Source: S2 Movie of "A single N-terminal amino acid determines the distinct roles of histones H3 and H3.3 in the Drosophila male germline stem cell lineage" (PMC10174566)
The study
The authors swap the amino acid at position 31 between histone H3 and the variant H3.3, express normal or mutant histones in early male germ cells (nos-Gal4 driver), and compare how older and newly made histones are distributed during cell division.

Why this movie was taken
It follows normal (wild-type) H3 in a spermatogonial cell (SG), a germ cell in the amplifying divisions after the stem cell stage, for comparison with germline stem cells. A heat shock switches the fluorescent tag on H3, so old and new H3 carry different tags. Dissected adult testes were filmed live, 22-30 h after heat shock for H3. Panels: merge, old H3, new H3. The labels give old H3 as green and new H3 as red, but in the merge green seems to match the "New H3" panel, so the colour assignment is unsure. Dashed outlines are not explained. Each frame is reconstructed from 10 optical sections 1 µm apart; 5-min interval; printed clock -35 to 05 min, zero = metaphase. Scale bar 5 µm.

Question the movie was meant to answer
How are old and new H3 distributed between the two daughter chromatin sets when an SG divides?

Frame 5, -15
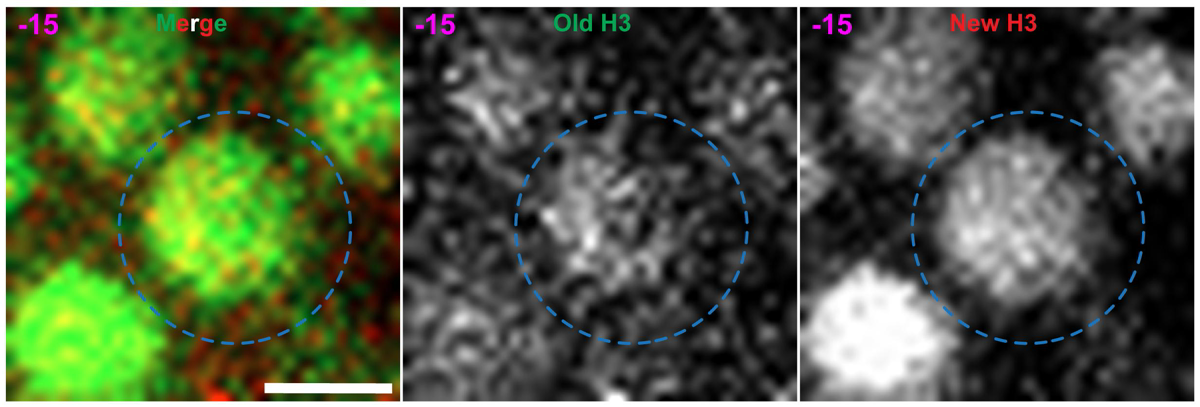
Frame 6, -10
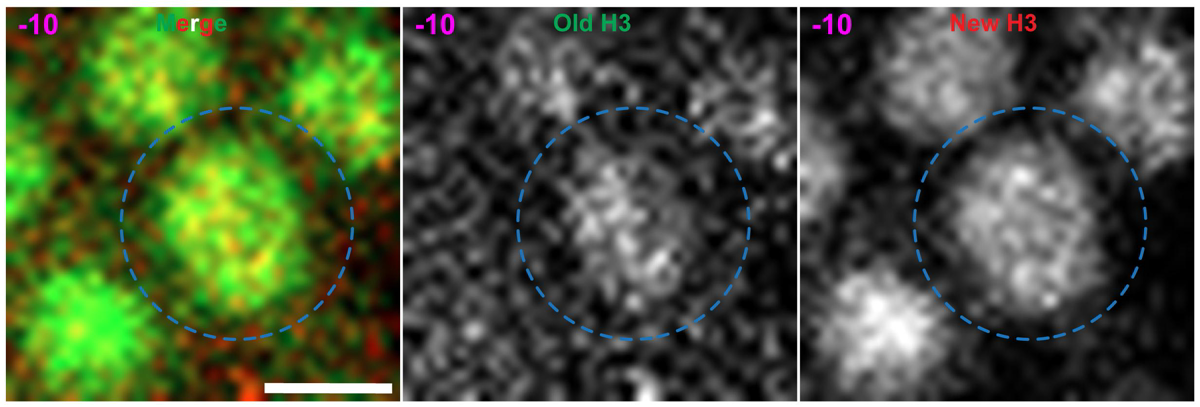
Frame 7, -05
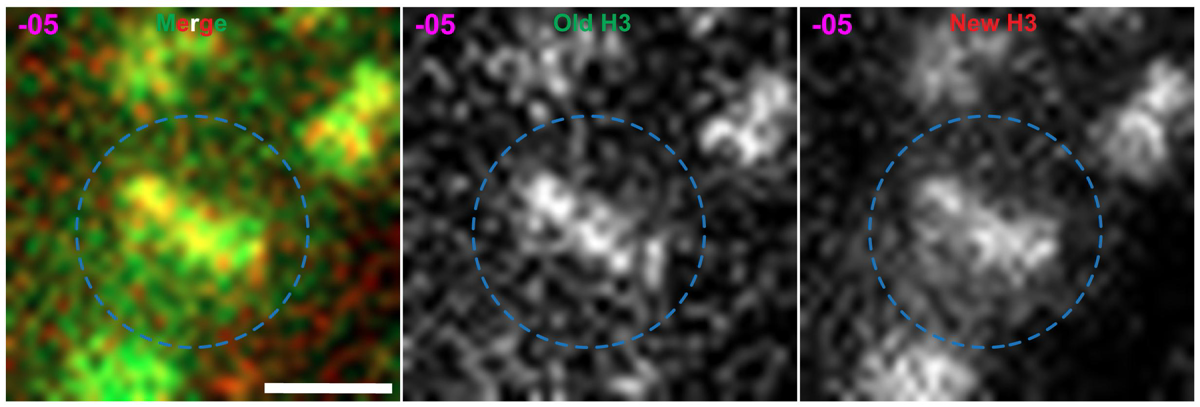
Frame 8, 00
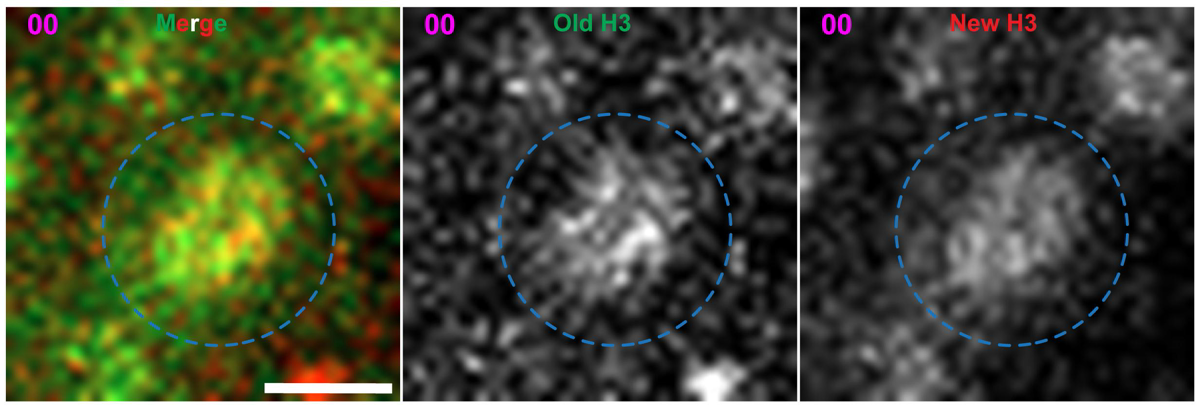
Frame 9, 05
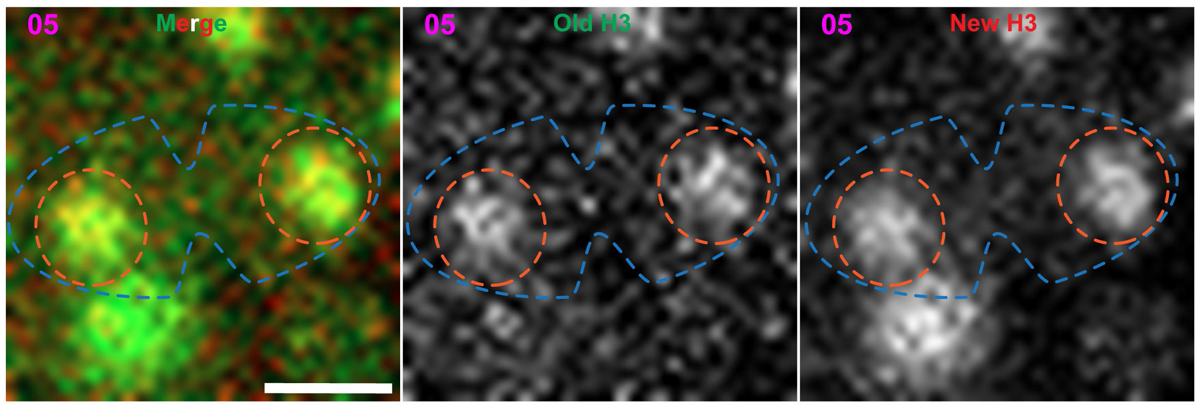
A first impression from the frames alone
New H3 leaves chromatin at mitosis far more than old H3, and the shift may partly reverse once the sets have separated. Seen: new H3 fills only the nucleus, with dark cytoplasm, through -10. At -05 and 00 it forms a cytoplasmic haze, and its chromatin signal drops while old H3 on the chromatin gets brighter. The notes measured an old-to-new ratio rising from about 0.7 to 1.2. At 05 the daughter sets look less old-rich in the merge than the oval at 00, which hints that new H3 is partly regained. Known: histones in nucleosomes stay on mitotic chromosomes, while soluble ones can disperse when the envelope opens. Inference: much of the tagged new H3 in G2 may be a free, chaperone-bound pool that is re-imported at telophase. If so, interphase or telophase new H3 signal overstates what the sister chromatids inherit and could blur a real inheritance asymmetry.

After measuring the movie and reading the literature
One histone label weakens on chromosomes in mitosis
In the one dividing germ cell followed here, chromosomes lose more of the histone signal labelled "new" than of the "old", but in two of the paper's four other movies, one cell each, the "old" label is the one lost, so histone age is not shown to be the cause.

The tests that would settle this, full-depth sums, an envelope marker and both tag orders for one histone filmed live, cannot be run on these projected files. What follows is what is seen in one cell per movie; the cause is untested.

Histones in nucleosomes normally ride chromosomes through mitosis (established knowledge). In the outlined spermatogonium the chromatin old/new ratio is flat at 0.60-0.64 for six frames, then 0.94, 0.98 and 0.83, and the jump survives changes of mask and background. New-label cytoplasm rises from 11-27 to 47 at -05. Two of three neighbours shift too, while the non-mitotic one is unchanged at -05 but moves at 00, when focus probably contributes.

Three measurements limit the claim. Old label also hazes at -05, by a similar fraction of its own nuclear level (about 0.16 against 0.20, arithmetic on), so "far more" rests on the chromatin ratio. Projected chromatin sums also fall for both labels in S3, where no differential shift is seen. And the recovery at 05 is not shown: the new chromatin sum does not rise.

Across five movies, new is preferentially lost in 2 of 5 (main, S1), old in 2 of 5 (S4 H3.3, S5 H3.3S31A), neither in 1 of 5 (S3 H3A31S). Age alone is therefore not supported as a general rule. By the legends the depleted label is EGFP in 4 of 5; by merge colour it is green in 3 of 5 and red in S1. The paper's text and fly list contradict the S1/S2 legends on tag order, and variant changes with construct, so tag, age and variant cannot be separated.

A non-chromatin pool dispersing at envelope opening is the likeliest process (about 0.65, inferred). S5 fits well, with old signal redistributed and total conserved. S1 fits poorly: its new label loses total signal and its absolute cytoplasmic signal does not rise, so differential condensation or projection effects may dominate there.

The source paper plots only telophase sister ratios. Its reviewer response says washes remove most free histones from fixed samples, which does not cover live movies. The nearest paper opened, PMC9134767, from the same lab, already suggests non-chromosome-associated new histones in live germ cells, though its live and fixed spermatogonia agree (1.32 and 1.35), which argues against a large pool here. What is left as new is a time course in one spermatogonium and the opposite sign in two H3.3 movies. With near-symmetric spermatogonia (1.05 and 1.11), any effect on the paper's SG conclusion looks small.

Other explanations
1. Age: fresh H3 is the loose pool (first reader). For: both wild-type H3 movies (2 of 5); if merge colours are literal, these are a natural tag swap with the same result; the lab suggests free new histones. Against: opposite in 2 of 5, none in 1 of 5. About 0.3.
2. Variant: new H3 loose, old H3.3 evicted. For: old H3.3 turnover, faster in S31A. Against: two mechanisms needed. About 0.2. Construct order and variant change together, so tag, age and variant are not separable here; about 0.1 is left for none of them.
3. Main-movie labels swapped, so the depleted label is really old. For: fly list and text give GFP as old; merge green equals the "New" panel (0.94). Against: the S2 legend gives H3-mCherry-EGFP. About 0.2, overlapping the above.
4. Differential condensation of bound H3. For: the lab's reading, surviving clearance buffer and tag swap in fixed stem cells; S1 lacks an absolute cytoplasmic rise. Against: the lab finds little of it in SGs. About 0.15 as the main process, likelier in S1 than in the main movie.
5. Focus, bleaching, display. For: field dims at 00; S1 total falls. Against: unchanged neighbour at -05; opposite sign in S4/S5. About 0.1 as sole cause.

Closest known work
Nearest: PMC9134767 (passages opened). Same lab, tissue and H3 tag-switch, live GSCs and SGs; states old and new H3 separate at mitosis and that non-chromosome-associated new histones may raise the live compaction factor. Its live SG factor is 1.32 against 1.35 in fixed cells, which gives no sign of a free pool in SGs and counts against a large one here. Left as new: a ratio time course in one SG, and the opposite sign in two H3.3 movies.
PMC9640340 (passages opened): both tag orders exist.
PMC10058107 (passages opened): soluble histones under 1% of total in cells, so a large pool would be unusual or due to the transgene.
PMC12993947, PMC12993950 (keyword search): no free-pool passage found.
PMC12595462: not readable. PMC13148224: search listing only.

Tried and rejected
- First outline mask failed, replaced and checked on an overlay; S1 frame 7 excluded.
- Threshold and background: the ratio jump persists.
- Dimming or bleaching as sole cause: rejected at -05, not at 00.
- Haze as proof of selective release: not upheld at -05, where old rises by a similar fraction of its own nuclear level.
- Chromatin sums as proof of release: not upheld alone, since both labels fall in S3.
- Regain at 05: not shown.
- S4 frames 3/5 near-duplicate, so S4 has six, not seven, independent pre-mitotic frames.
- Not testable here: full-depth totals, envelope timing, FRAP, controlled tag swap.

